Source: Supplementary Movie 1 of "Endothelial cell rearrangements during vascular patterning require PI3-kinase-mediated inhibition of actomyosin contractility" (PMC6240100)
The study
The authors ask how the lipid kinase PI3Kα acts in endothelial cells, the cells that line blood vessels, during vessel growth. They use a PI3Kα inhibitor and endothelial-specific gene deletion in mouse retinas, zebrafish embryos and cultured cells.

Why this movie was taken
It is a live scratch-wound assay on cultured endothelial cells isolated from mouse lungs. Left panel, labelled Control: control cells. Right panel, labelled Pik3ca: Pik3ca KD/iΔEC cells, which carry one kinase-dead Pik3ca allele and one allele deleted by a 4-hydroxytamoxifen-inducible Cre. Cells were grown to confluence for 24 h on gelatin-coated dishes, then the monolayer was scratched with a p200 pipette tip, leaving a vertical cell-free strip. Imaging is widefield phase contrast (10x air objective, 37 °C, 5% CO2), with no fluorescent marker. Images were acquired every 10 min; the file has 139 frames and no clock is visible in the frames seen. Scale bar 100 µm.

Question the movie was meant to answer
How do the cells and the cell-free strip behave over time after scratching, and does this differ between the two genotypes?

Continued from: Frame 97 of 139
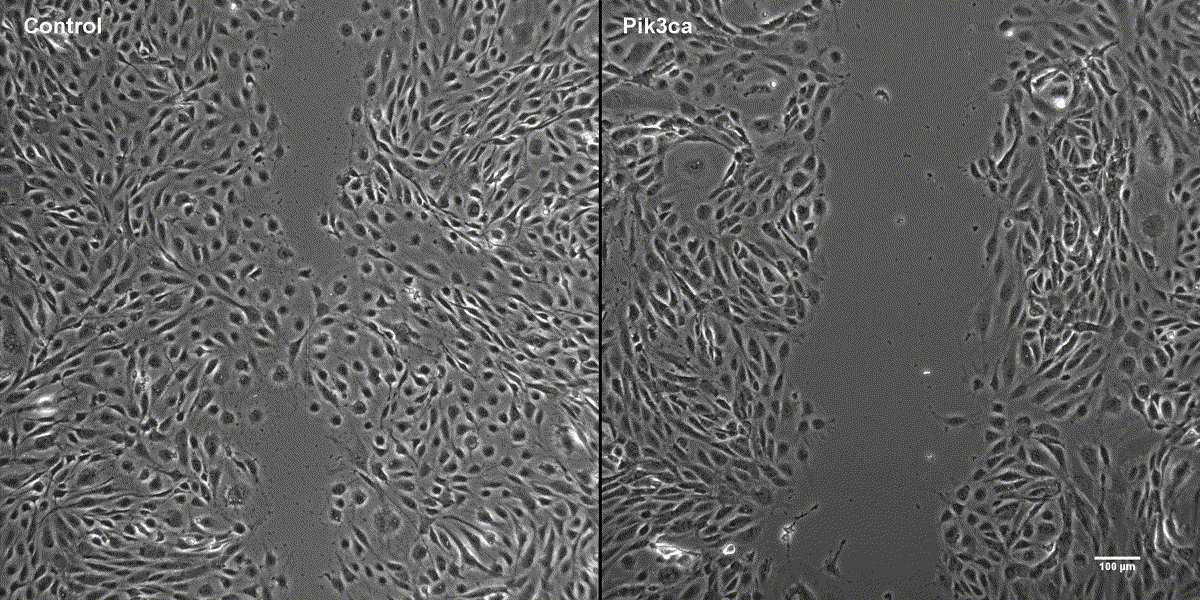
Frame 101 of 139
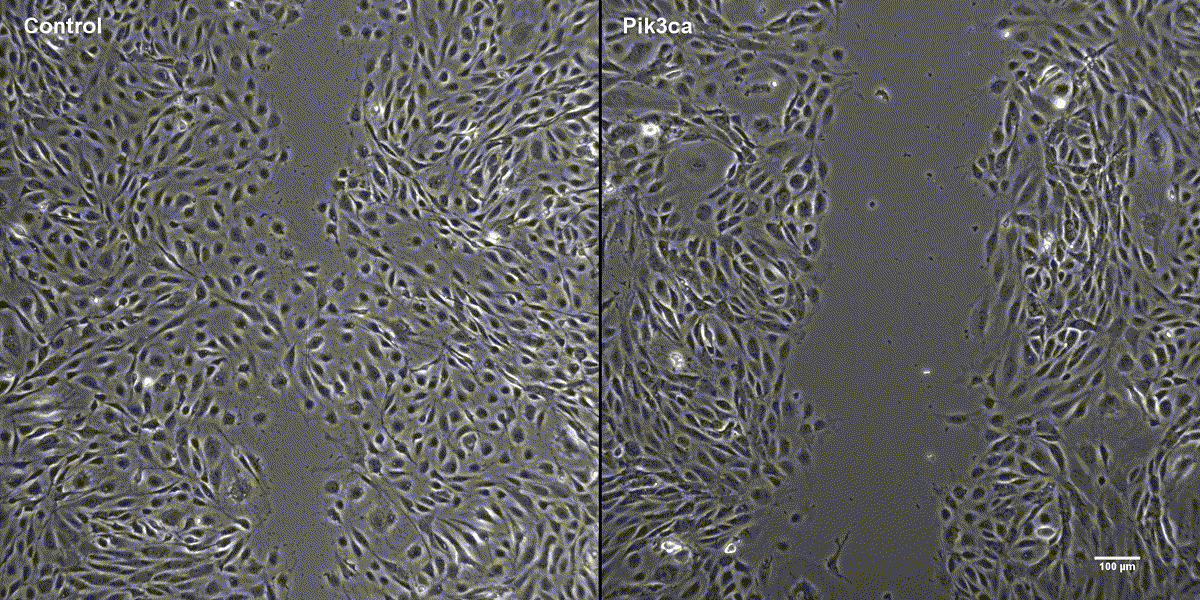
Control endothelial cells are consolidating the bridge rather than speeding up border advance. Over these 40 minutes the bridge remains continuous, and cells crowd into its upper end, so that pocket begins to shorten from below. The pockets' side borders close in by only about 10 µm, so closure now comes partly from cells filling in beside the junction as well as from the two fronts approaching.

Ahead of the lower-left border, the granular mutant cell divides. It pinches into two dark bodies that separate to about 60 µm within 20–30 minutes, so blebbing accompanied cytokinesis rather than death, and the front gains a forward cell. A granular cell in the control's right-hand sheet also fades, possibly after division, although its daughters are not clear.

Several cells round up or turn granular within the mutant sheets, including one beside the large spread cell, which could mean mitosis or death. The mutant strip closes by less than 10 µm and the lower-right scout stays put, so slow creep rather than this activity seems to move the border.

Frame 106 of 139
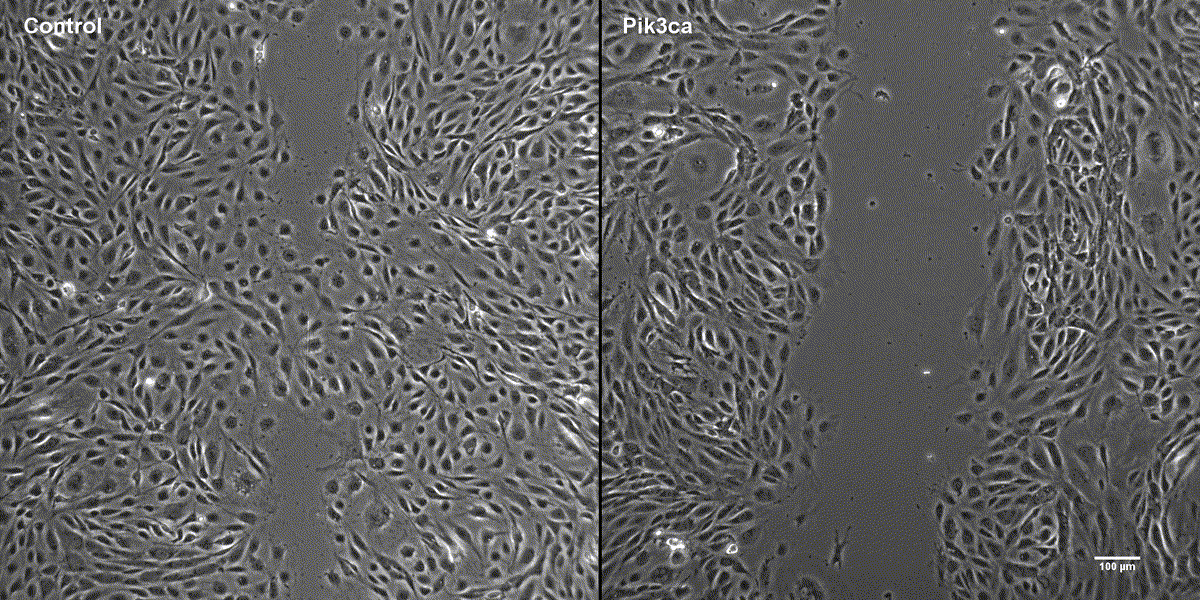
Control endothelial cells keep the bridge intact and fill in around it. Cells at the bridge's upper end pack roughly 60 µm further into the pocket above, whose side borders hardly move, while the lower pocket narrows by about 10 µm.

Behind the fronts, brief rounding continues in both sheets. A control cell just right of the bridge brightens, turns granular and fades within about half an hour, and a deep mutant cell in the lower right rounds into a small bright body and flattens again on a similar timescale. The granular cell in the mid-left mutant sheet also gives way to slender dark cells. Such quick recovery favours mitosis or transient blebbing over death, though daughters are not clearly resolved.

The mutant strip closes by about 10 µm over these 50 minutes, most clearly in its upper half. The lower-right scout draws in its processes and slips slightly back. The isolated cell ahead of the lower-left border instead crawls nearly 30 µm, but along the strip rather than across it. Forward mutant cells can therefore move, yet without a steady heading into the gap.

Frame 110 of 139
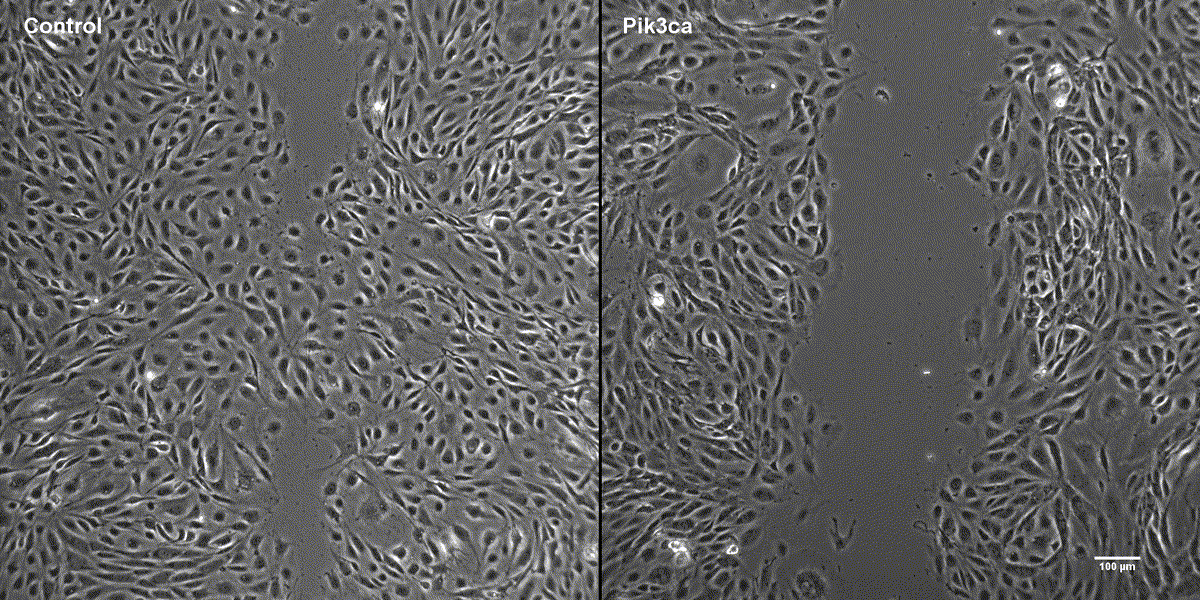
Control endothelial cells keep consolidating the bridge and narrow the upper pocket by roughly 15–20 µm over these 40 minutes, mostly as its left border advances. The bridge stays continuous. The lower pocket hardly narrows, though a cell on its right spreads a thin process into the space. Closure thus combines local filling beside the bridge with advance of the remaining open border.

Mutant endothelial cells advance by about 10 µm of closure. The isolated cell ahead of the lower-left border folds into a V as it moves some 20 µm along the strip, and border cells on the right margin hold short processes over bare matrix. Protrusion continues, but little of it becomes movement across the gap.

In the mid-left mutant sheet, a phase-bright contour within a large rounded outline contracts into a compact, very bright body within about 20 minutes. This could be mitotic rounding, blebbing or death; no daughters are resolved. The bright control cell in the right-hand sheet dims beside a rounded neighbour, so such rounding occurs in both genotypes.

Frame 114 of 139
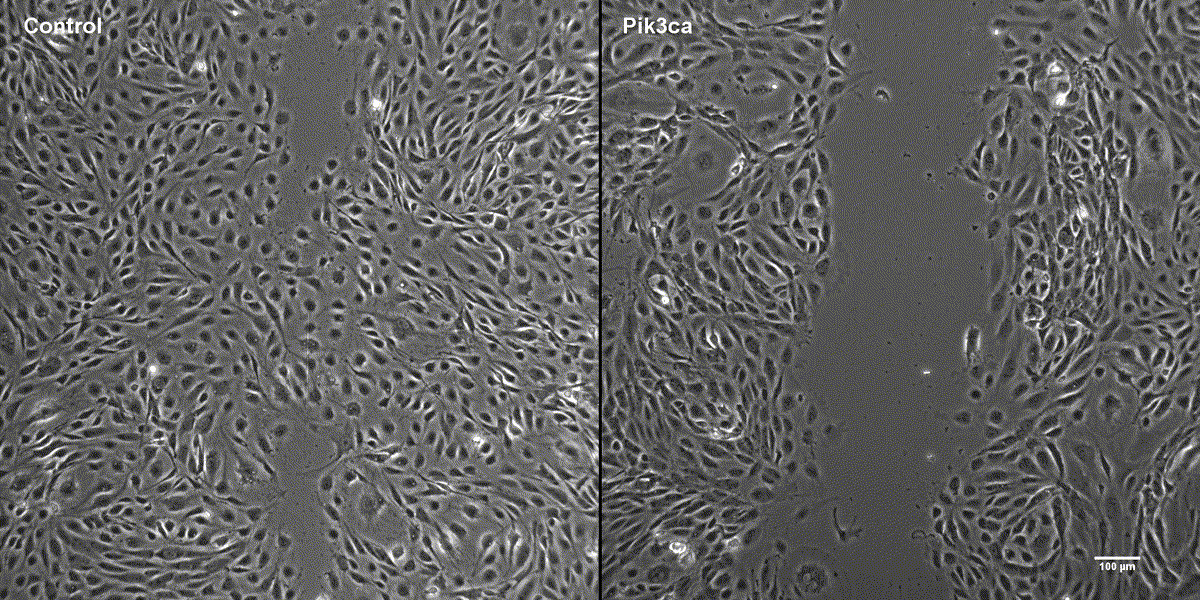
Control endothelial cells keep closing both pockets, by roughly 15 µm each over 40 minutes, the upper one mainly from its left border, while the mutant borders creep by about 10 µm. The bridge stays continuous and cells remain crowded at its upper end. At the top of the lower pocket, a right-hand cell keeps its thin process across the space, so neighbours are probably closing it from the bridge end as well as from the sides.

On the mutant right margin, a flat border cell abruptly becomes narrow and phase-bright in the last 10 minutes. It has probably lost spread area by contracting, either to divide or to retract, so the front's hold on bare matrix is reversible. The isolated cell below the left border again reshapes nearly in place.

The bright body in the mid-left mutant sheet persists, stretching inside its rounded outline without producing daughters, which makes simple mitotic rounding less likely than the previous note allowed. Vacuolation or one cell enclosing another could explain it.

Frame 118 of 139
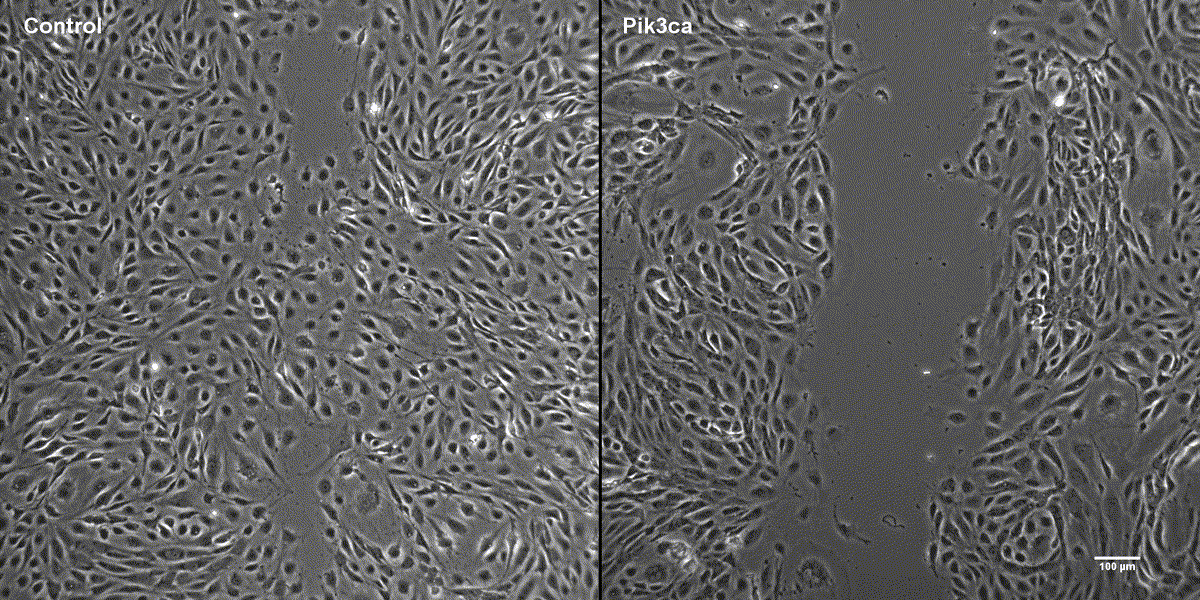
Mutant endothelial cells divide at the wound edge while their border keeps creeping. The right-margin cell that had just become narrow and phase-bright pinches into an hourglass, then within about 30 minutes gives way to two small dark cells that flatten again. That sequence fits mitotic rounding, a cleavage furrow and respreading, and so settles the previous note's choice between division and retraction. The daughters lie along the margin rather than across it. Low PI3Kα activity therefore permits division even at the front, though rates cannot be compared. The strip closes by about 10 µm in these 40 minutes, and the lower-right scout regains some 20 µm.

Two other mutant cells, one near each border, brighten, turn granular and fade within about 20–30 minutes, as does a control cell right of the bridge. These too are probably divisions with surface blebbing, though their daughters are less clear.

The control bridge persists. The lower pocket loses about half its bare area, while the upper one shrinks more slowly. An upper-left mutant border cell stretches a long process into the gap while its body stays put, again separating protrusion from advance.

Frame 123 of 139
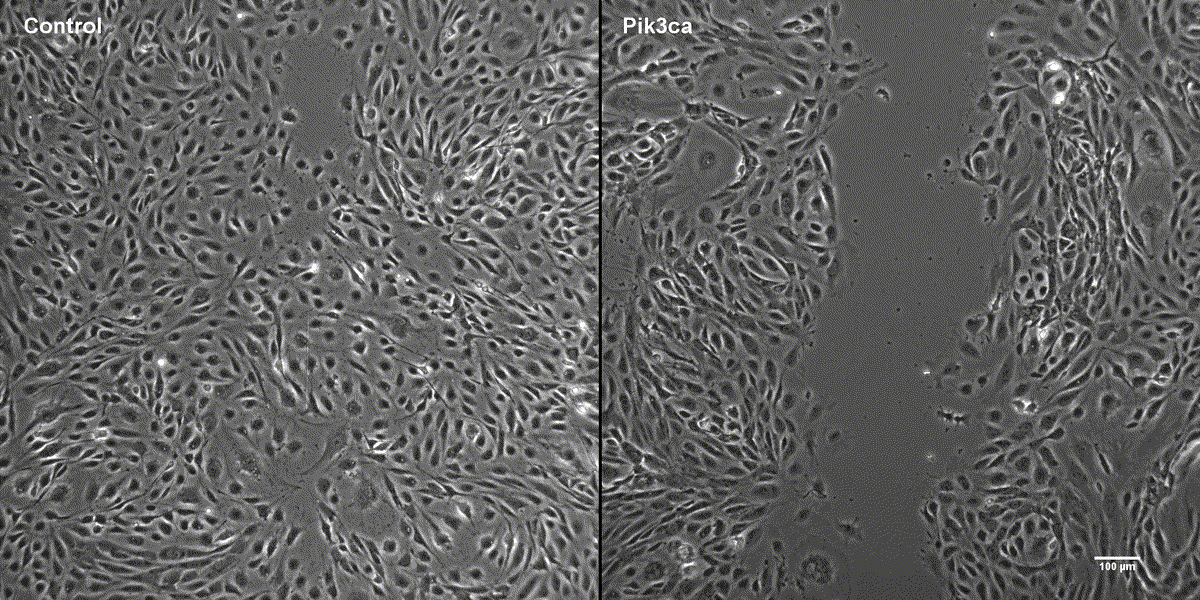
Mutant endothelial cells divide both in and just behind the bare strip, while the strip itself closes by about 10 µm over these 50 minutes. The lower-right forward cell abruptly gives up its spread shape, turns narrow and phase-bright, then within about 20 minutes becomes two dark bodies with short spiky processes. This fits mitotic rounding, cytokinesis and retraction fibres left on the matrix. Just behind the right border, another mutant cell rounds into a bright ring and resolves into two lobes within about 20 minutes, so it is dividing too. The isolated cell below the left border stays compact and spiky, almost in place.

Control endothelial cells keep the bridge intact and crowd it from both sides. The upper pocket narrows by roughly 15–20 µm and the lower one almost disappears beneath flat cells, so closure still comes from advancing borders as well as local filling. Within the bridge, a control cell becomes compact and phase-bright over the last 20 minutes, possibly entering mitosis, though it has not divided.

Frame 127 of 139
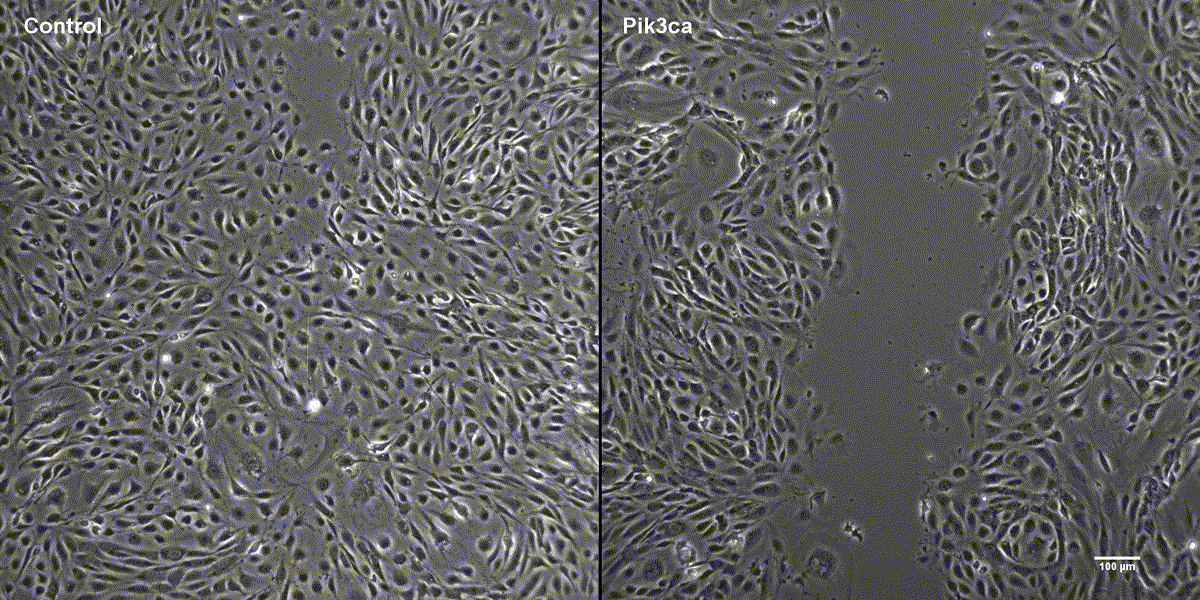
Control endothelial cells keep closing the upper pocket slowly, and mutant cells ahead of their borders finish or undergo division as the mutant strip closes by another 10 µm or so. Over 40 minutes the control pocket narrows by perhaps 10–20 µm and cells crowd into its lower end. What remains below the bridge is hard to tell from very flat cells, so closure there is probably nearly complete.

A control cell at the pocket's left border turns granular, then gives way within about 10 minutes to two small dark cells, so division probably adds cells at this front too. The compact bridge cell dims without clear daughters, leaving the mitosis call unproven. Lower down, another control cell rounds into a bright sphere, possibly entering mitosis.

The two daughters of the mutant's lower-right forward cell move apart to about 70–80 µm, one reaching the right border while the other stays ahead of it. The isolated mutant cell below the left border rounds up and within about 20 minutes pinches into two bodies, so it too is dividing. A cell just behind the right border turns granular and fades, without clear daughters.

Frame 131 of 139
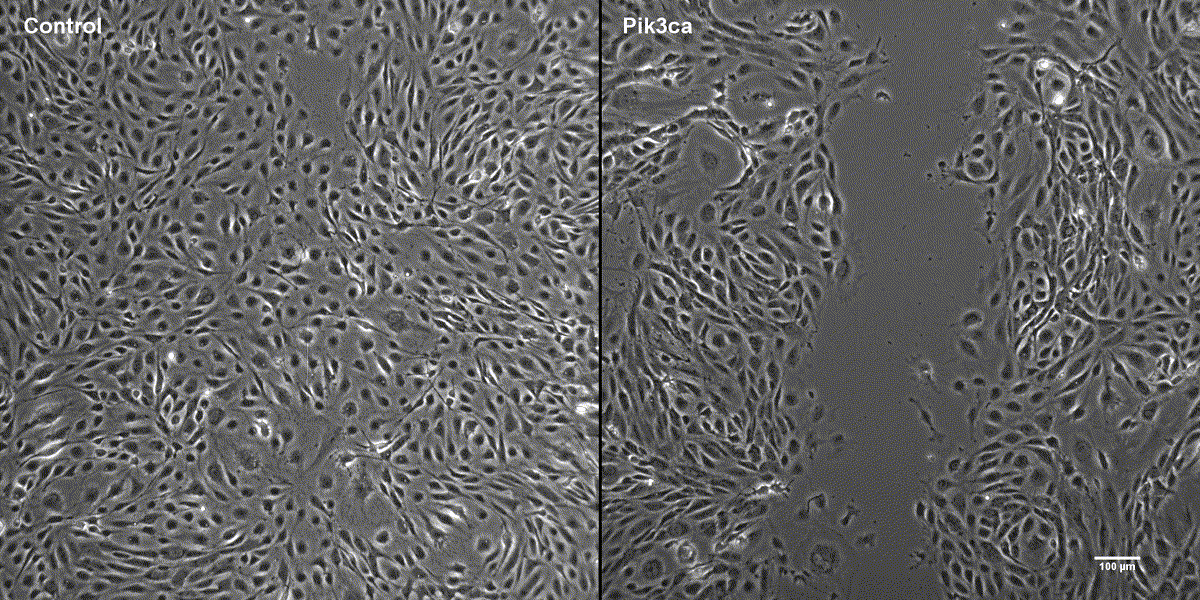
Cells in both genotypes keep dividing as the open edges creep inward, so new cells add to sheets that are still advancing. In the control, the bright sphere low in the former gap becomes lobed, then gives way within about 20 minutes to small dark cells that settle back among their neighbours, which supports the earlier suggestion of mitosis. A second control cell to its right brightens and resolves into what look like two small bodies, probably another division. The upper control pocket loses about a third of its bare area, while the region below the bridge remains covered by cells.

Below the mutant left border, the two daughters of the isolated cell move apart to about 60 µm. On the right, the forward daughter re-extends, but mostly along the strip rather than across it, so its contraction was reversible. The mutant strip closes by about 10–15 µm over these 40 minutes and remains wide. Division and spreading thus continue with low PI3Kα activity, while movement across the gap is slow.

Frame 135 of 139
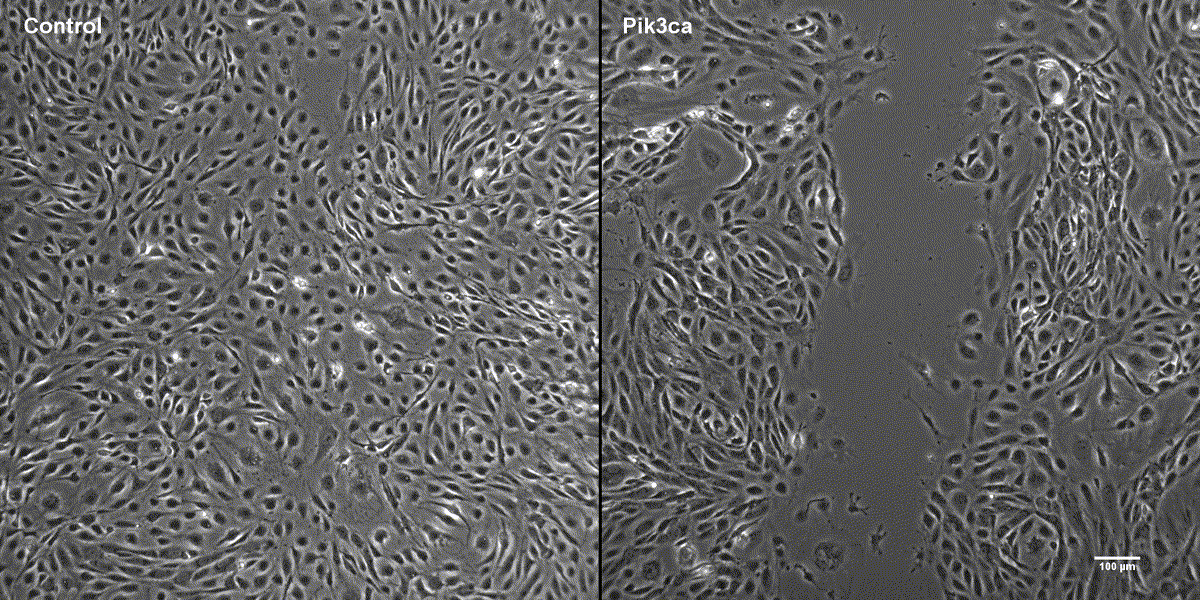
Control endothelial cells keep dividing where the sheets have merged, while the last open edges close slowly. In the lower former gap, a narrow, phase-bright cell pinches into two small adjacent bodies within about 20 minutes and they stay paired, which fits cytokinesis. Nearby, a slender cell beside a large flat one rounds into a bright body in the last 10 minutes. It is probably dividing too, although blebbing is not excluded. Another cell in the right-hand sheet stays round and bright for about 30 minutes without resolving daughters. Division may help to fill the merged sheet, and the upper pocket loses about a third of its remaining bare area.

The mutant gap closes by roughly 10–15 µm over these 40 minutes, with most of its length taking part. Below the left border, the two small daughters have moved slightly apart and carry short spiky processes. The elongated forward cell on the right still lies along the strip. New cells and protrusions thus continue with low PI3Kα activity, while the front advances only slowly.

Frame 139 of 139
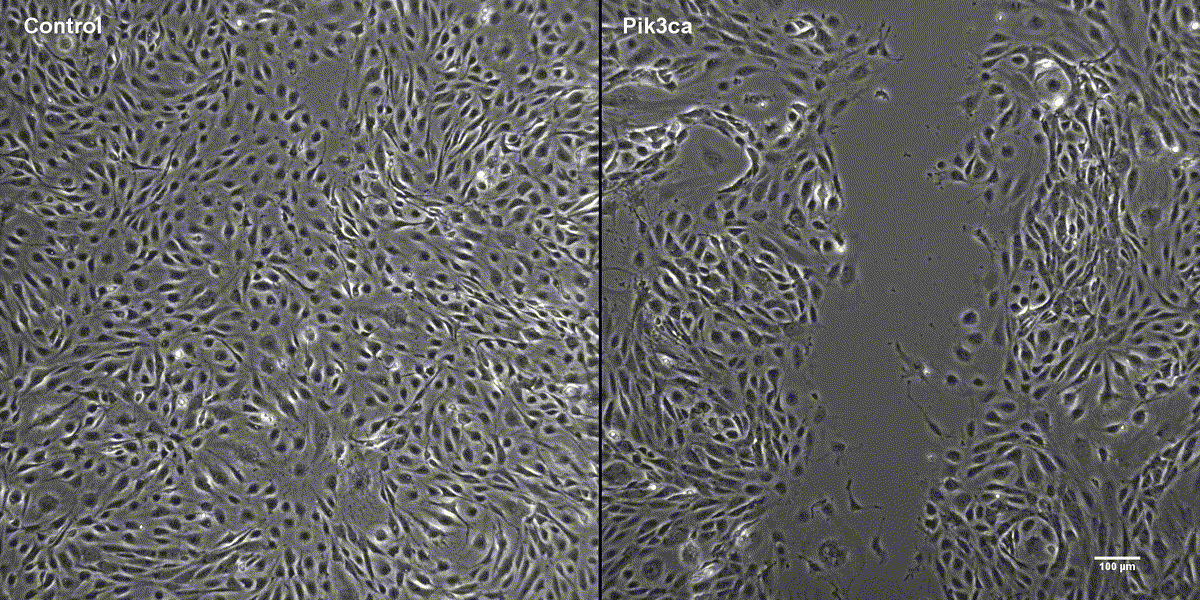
Control endothelial cells end the 23 hours as an almost continuous sheet, with only a small pocket near the top of the former gap. Division continues where the fronts merged: the cell that had rounded beside the large flat one gives way within about 20 minutes to a pair of small dark cells, which supports the earlier call, and another cell lower down has just rounded. The bright cell in the right-hand sheet persists undivided, so arrest or death is now more plausible.

Mutant borders close by about another 10 µm. The bare strip now averages roughly 230 µm, from about 500 µm at the start, so rather more than half has closed; it is widest, near 300 µm, around mid-height and narrowest where scattered cells occupy its lower part. One left-margin cell rounds up without resolved daughters. The forward right-hand cell stretches a branched process slightly into the gap but barely follows it.

Overall, low PI3Kα activity spares division and protrusion but slows collective advance, possibly through protrusion strength, junction or rear-contractility control. This single field cannot exclude effects of density or of altered proliferation rate.

